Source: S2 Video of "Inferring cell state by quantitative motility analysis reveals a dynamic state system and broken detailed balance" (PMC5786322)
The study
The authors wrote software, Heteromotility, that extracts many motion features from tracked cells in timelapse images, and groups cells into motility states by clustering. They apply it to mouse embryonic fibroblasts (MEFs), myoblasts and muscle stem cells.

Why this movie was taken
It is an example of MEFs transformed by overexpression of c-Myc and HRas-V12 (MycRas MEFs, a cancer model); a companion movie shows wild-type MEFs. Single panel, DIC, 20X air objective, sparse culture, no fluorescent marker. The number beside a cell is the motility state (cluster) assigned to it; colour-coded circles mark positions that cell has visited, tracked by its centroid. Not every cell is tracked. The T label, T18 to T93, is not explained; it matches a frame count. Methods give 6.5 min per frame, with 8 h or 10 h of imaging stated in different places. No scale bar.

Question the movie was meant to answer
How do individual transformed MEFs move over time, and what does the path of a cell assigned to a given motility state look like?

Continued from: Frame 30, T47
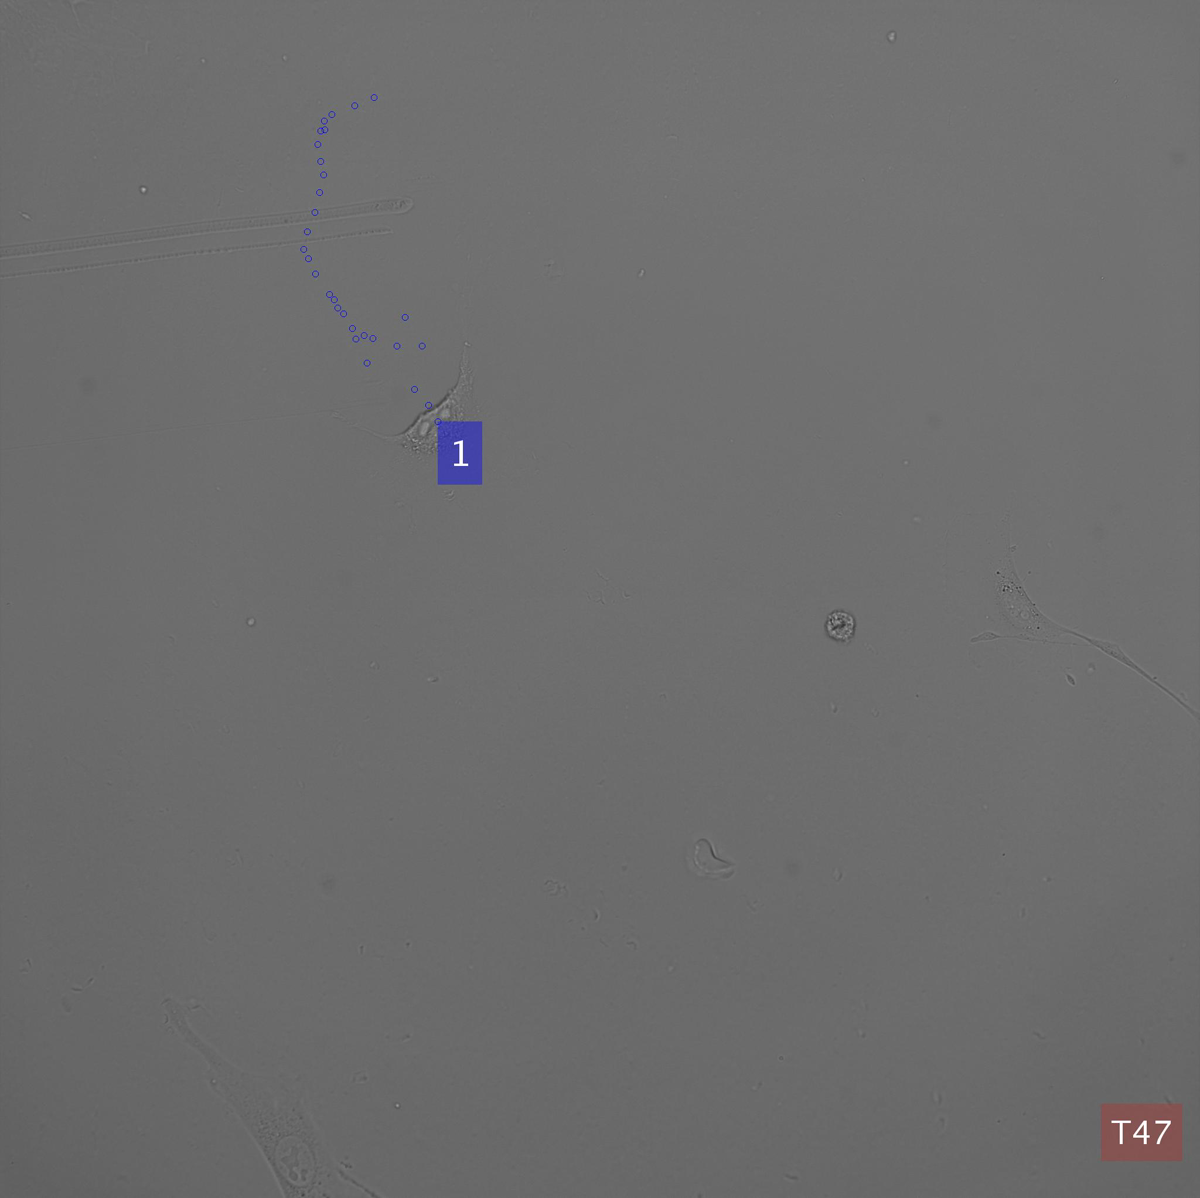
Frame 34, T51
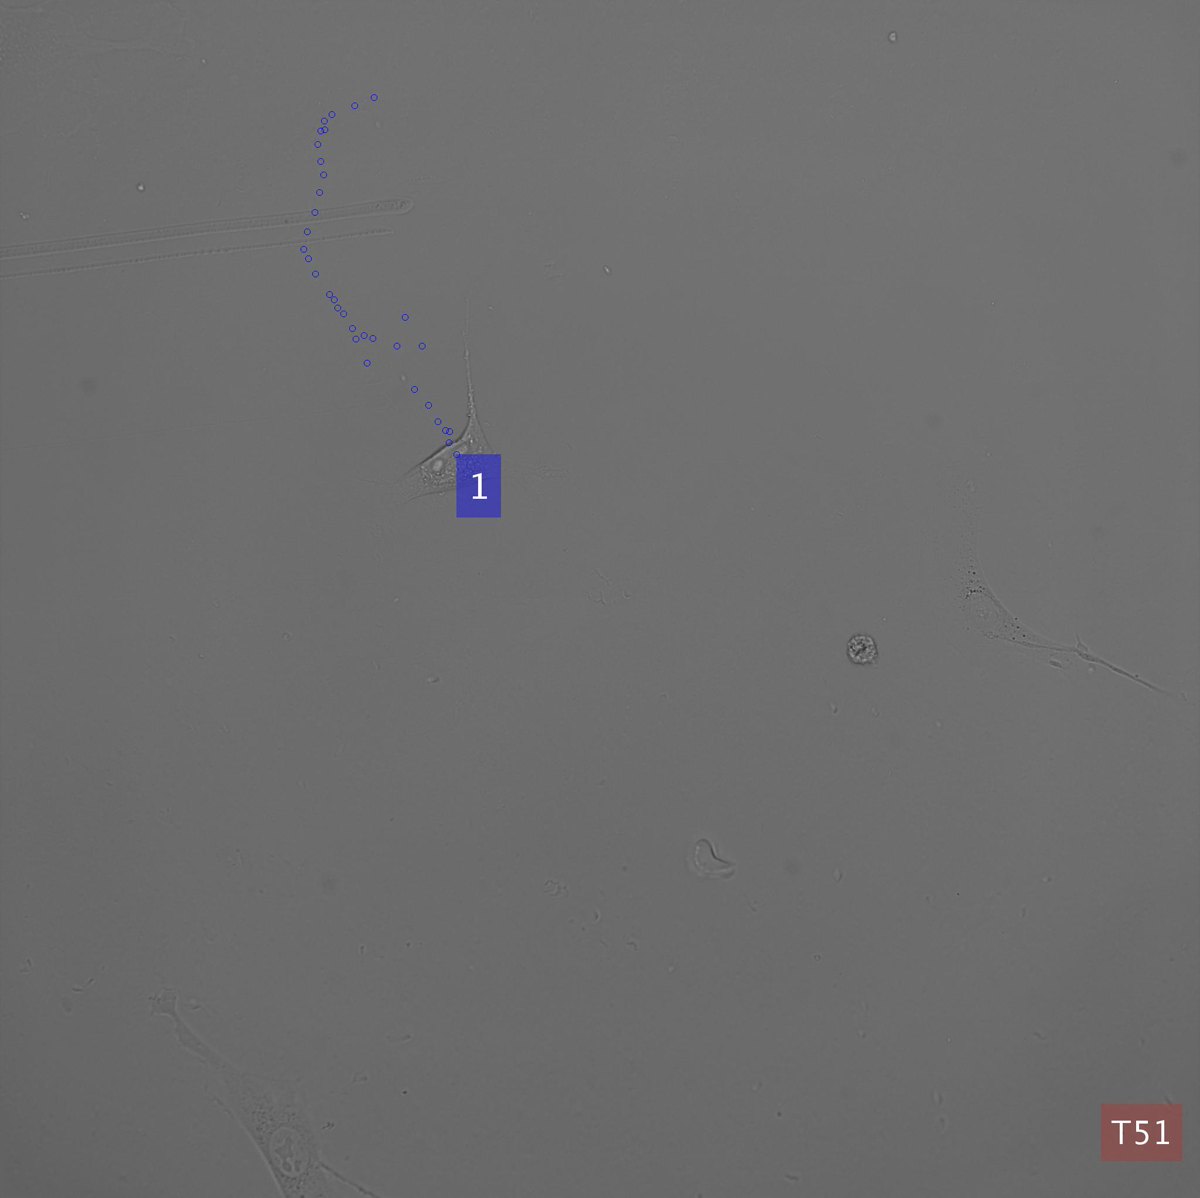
The tracked fibroblast keeps moving broadside and drags one trailing corner out into a new tail. The corner nearest the scratches becomes a long, straight, tapering strand whose faint far end holds roughly the same place, close to where the arm lost at T46 had been attached. It is therefore probably an adhesive anchor paid out as the body leaves, formed on fibres that the recoiled arm never fully released, rather than a growing arm. The smooth edge between the trailing corners persists, as expected if actomyosin tension spans them.

The opposite corner releases instead: its faint outlying strand fades, a small forked knob appears at T50, and by T51 it is a point trailing fine fibres. This resembles brief membrane collapse after adhesion failure.

Centroid steps shrink to T49, then lengthen on nearly the same heading. The nucleolus-like profiles move a similar distance, so this is real translocation, driven by a front the label largely hides.

The granular cell also polarises: it loses its side process, its body advances, and its tapering tail pulls clear of the right border. The lower cell's body creeps forward behind its splayed arm.

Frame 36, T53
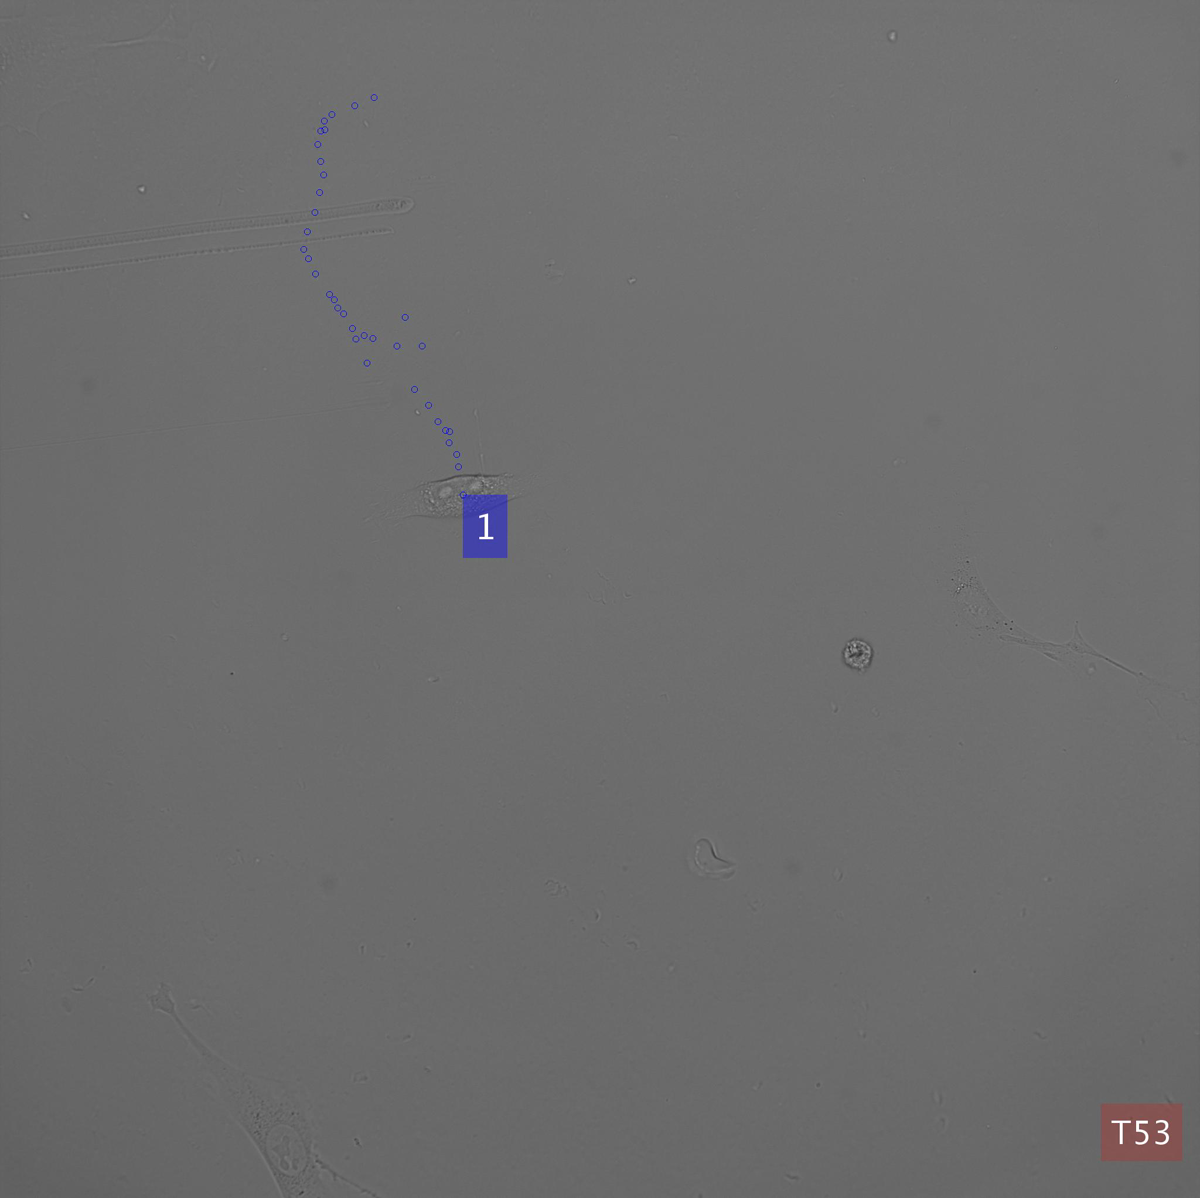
The tracked fibroblast releases its newest tail and moves ahead faster, still broadside. At T52 the tail is already thinner and shorter while the body creeps on. By T53 its tapered shaft is gone, leaving only a faint, broken strand along its old line, probably a retraction fibre. That supports the T51 reading of a tail anchored by adhesions. Their failure probably freed stored tension, with actomyosin contraction pulling the corner in.

The centroid step more than doubles at T53. The two nucleolus-like profiles also speed up, and the one nearer the lost tail travels farther, so the cell translocates and rotates. Tail absorption probably adds a smaller outline change.

The body is now a flat spindle across its direction of travel, its rear edge straighter and fine strands at both ends. Those strands could be retraction fibres or new side protrusions.

A faint thread now links the granular cell's tail to the right border, so it had not clearly pulled free. A probable cell process appears in the corner beyond the path's start; the lower cell's arm is paused.

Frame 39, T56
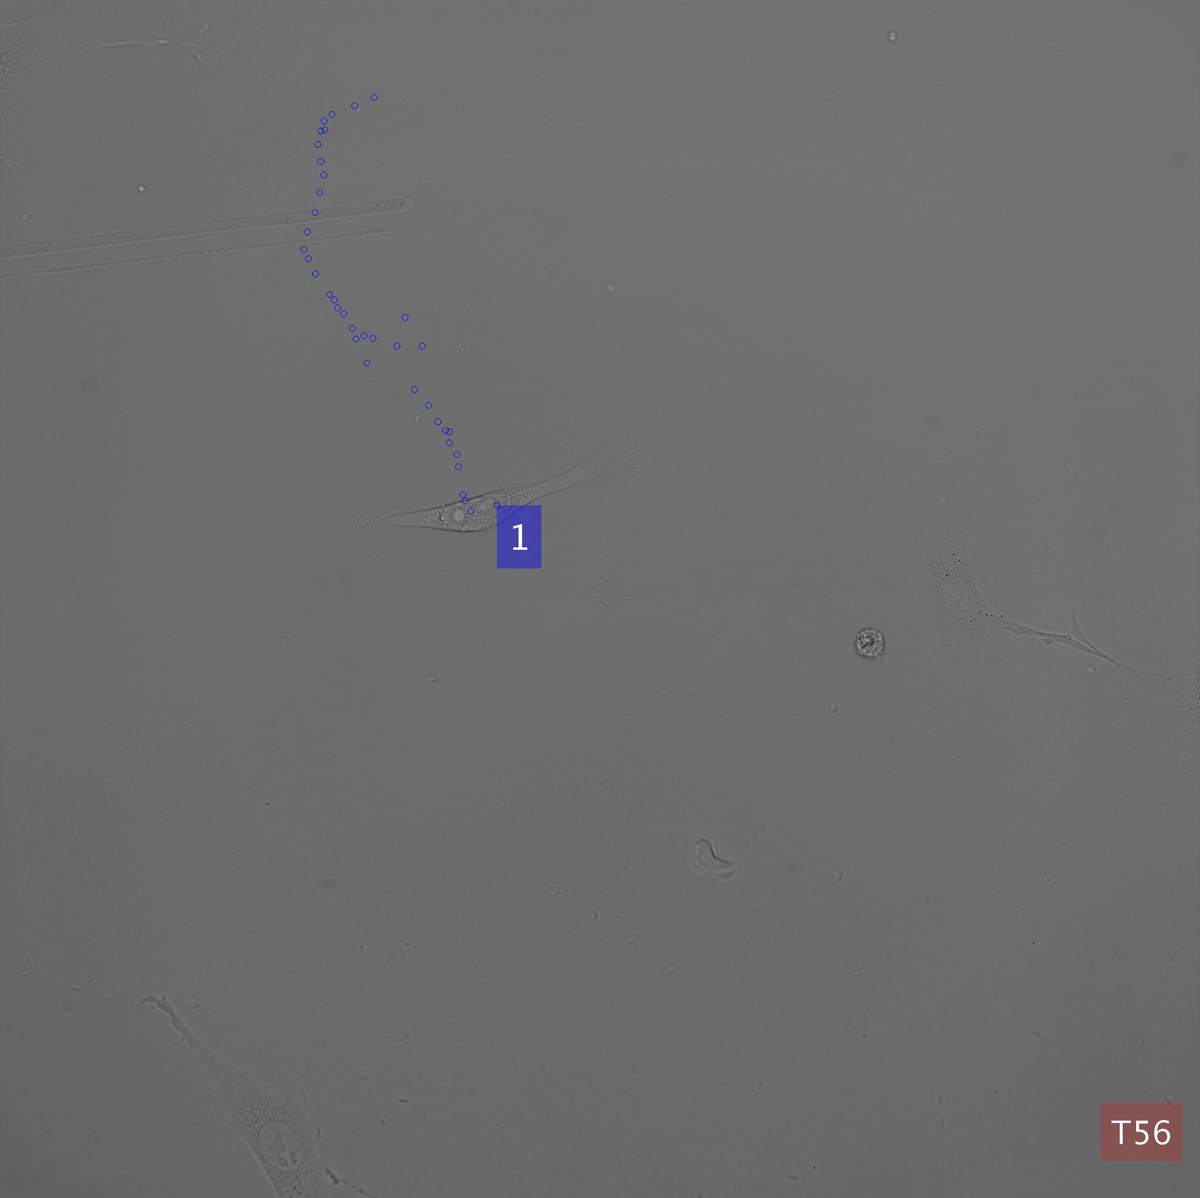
The tracked fibroblast gives up its broadside advance and repolarises along its long axis. From T54 the end nearer the lost tail sends out a thin, faint process. It reaches a small ragged fan by T55, and by T56 its shaft has thickened into a forked arm. Its tip lies well beyond the cell's earlier outline, so at this end the strands left unresolved at T53 were probably the start of a protrusion, not retraction fibres. Actin assembly and new adhesions probably extended the tip first, with cytoplasm then filling the shaft. The opposite end also spreads briefly, then draws into a taper with a knobbly tip, probably a new tail.

The clearer nucleolus-like profile continues along the old heading to T55, then nearly stalls and edges toward the arm. The large T56 centroid step therefore mostly reflects arm growth, with translocation lagging behind. The broadside front seems to have lost its drive, as the visible margin is now smooth.

The granular cell inches onward behind a slimming tail.

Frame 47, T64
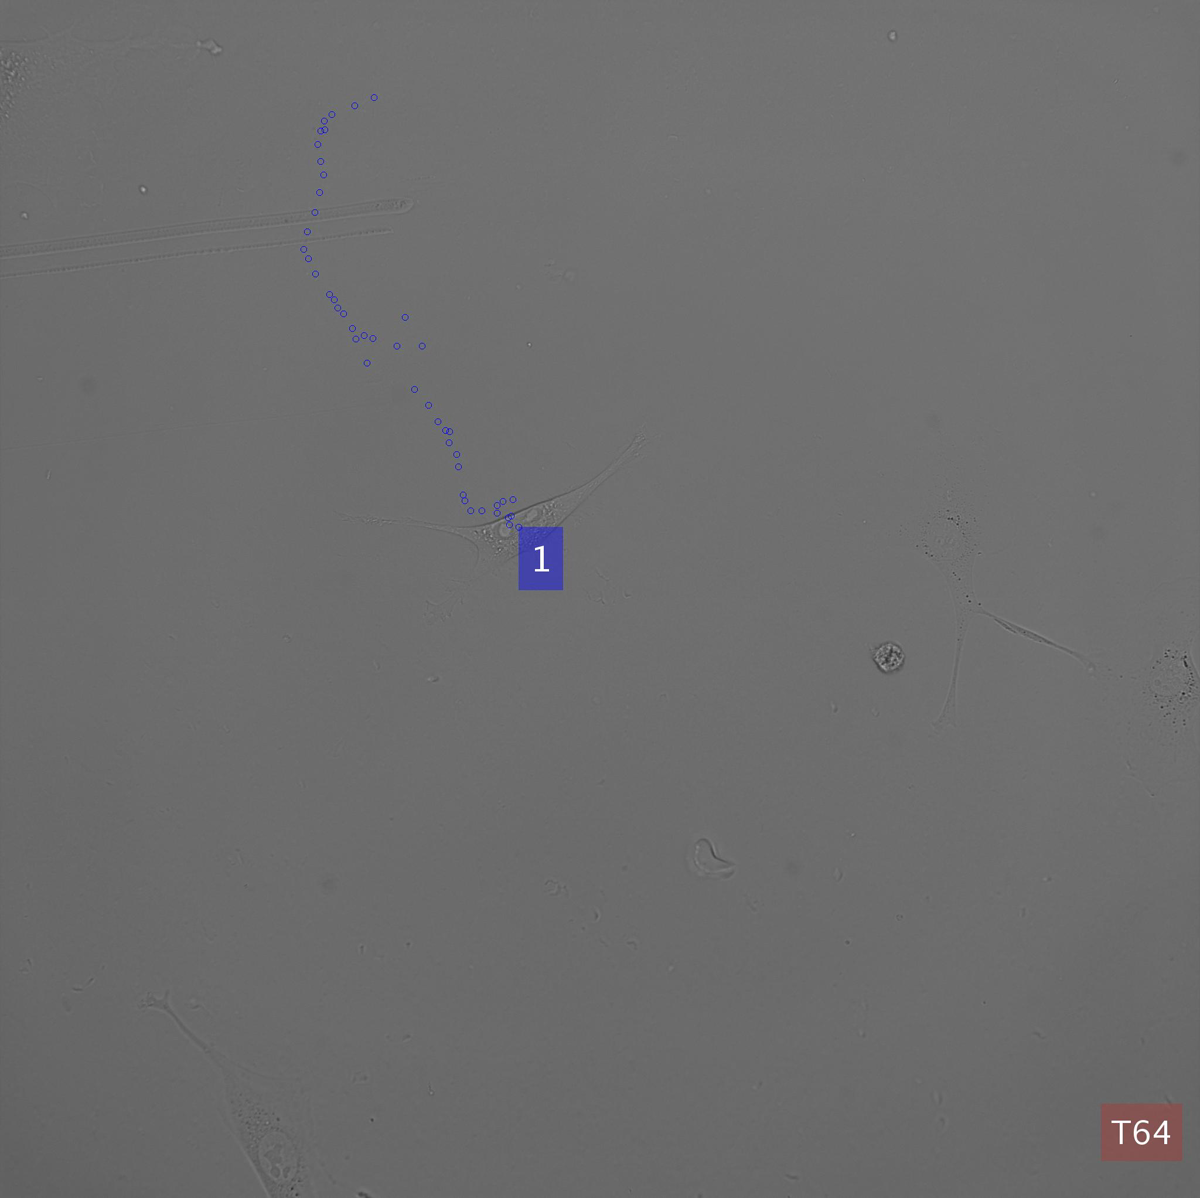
The tracked fibroblast hauls its body toward the arm it grew by T56, then stalls between two anchors and spreads sideways. The nucleolus-like profiles move along the arm fastest between T57 and T61, then slow, supporting the reading that translocation lagged behind arm growth. The arm's tip gains little reach and its fork slims to a taper, so it probably changed from front to adhesive anchor. The opposite tail stretches into a thin strand as the body leaves, its far end still attached.

From about T61 the underside bulges, and by T64 a faint, ragged fan reaches out from it on the side nearer the tail. Actin assembly has probably shifted there, while the smooth concave edge opposite suggests actomyosin tension between anchors. The centroid swings backward at T59 while the profiles keep advancing, so that step mainly reflects outline.

The granular cell's body advances, and it extends a slender side process by T63, while its tail shortens but still trails a faint thread. Another granular cell enters at the right border, and a granular cell body follows the process into the corner beyond the path's start.

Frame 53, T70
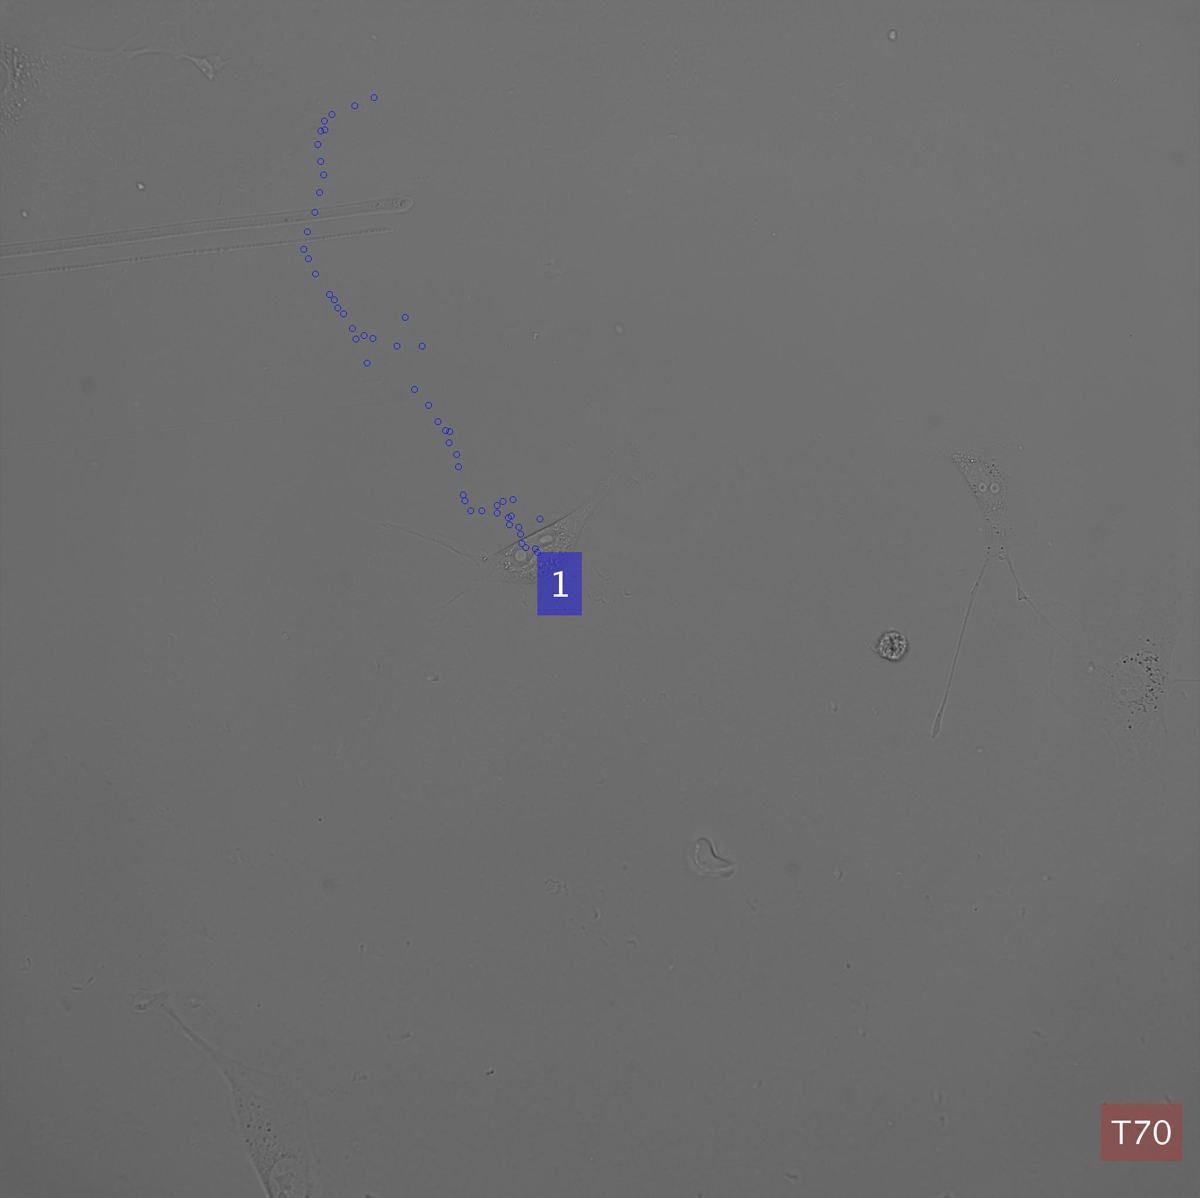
The tracked fibroblast is held by three processes, yet its body slips slowly broadside. The ragged fan of T64 narrows at T65 into a thin third arm that holds its tip through T69. The two nucleolus-like profiles move together almost at right angles to the old arm, so this is real translocation, but they do not head along the third arm either. That arm therefore looks like another anchor rather than the front. The pull may come from a margin hidden by the label, or from the balance of tension among the three arms, while the trailing edge between anchors stays straight. Only the brief T65 centroid jump toward the old arm, undone by T66, looks like changed outline.

All three processes then weaken. The old arm slims but holds its tip until T69, then its shaft shortens sharply by T70, leaving faint, ragged traces. The third arm breaks into faint strands at the same time, and the opposite tail draws in as a thread. This fits adhesion failure and recoil.

The granular cell repeats this cycle: its body advances, its old tail recoils to a small knob, and its side process becomes a long, anchored tail. The second granular cell advances inward, trailing a thread. The lower cell's nucleus drifts back from its stationary arm, so a persistent arm does not guarantee advance.

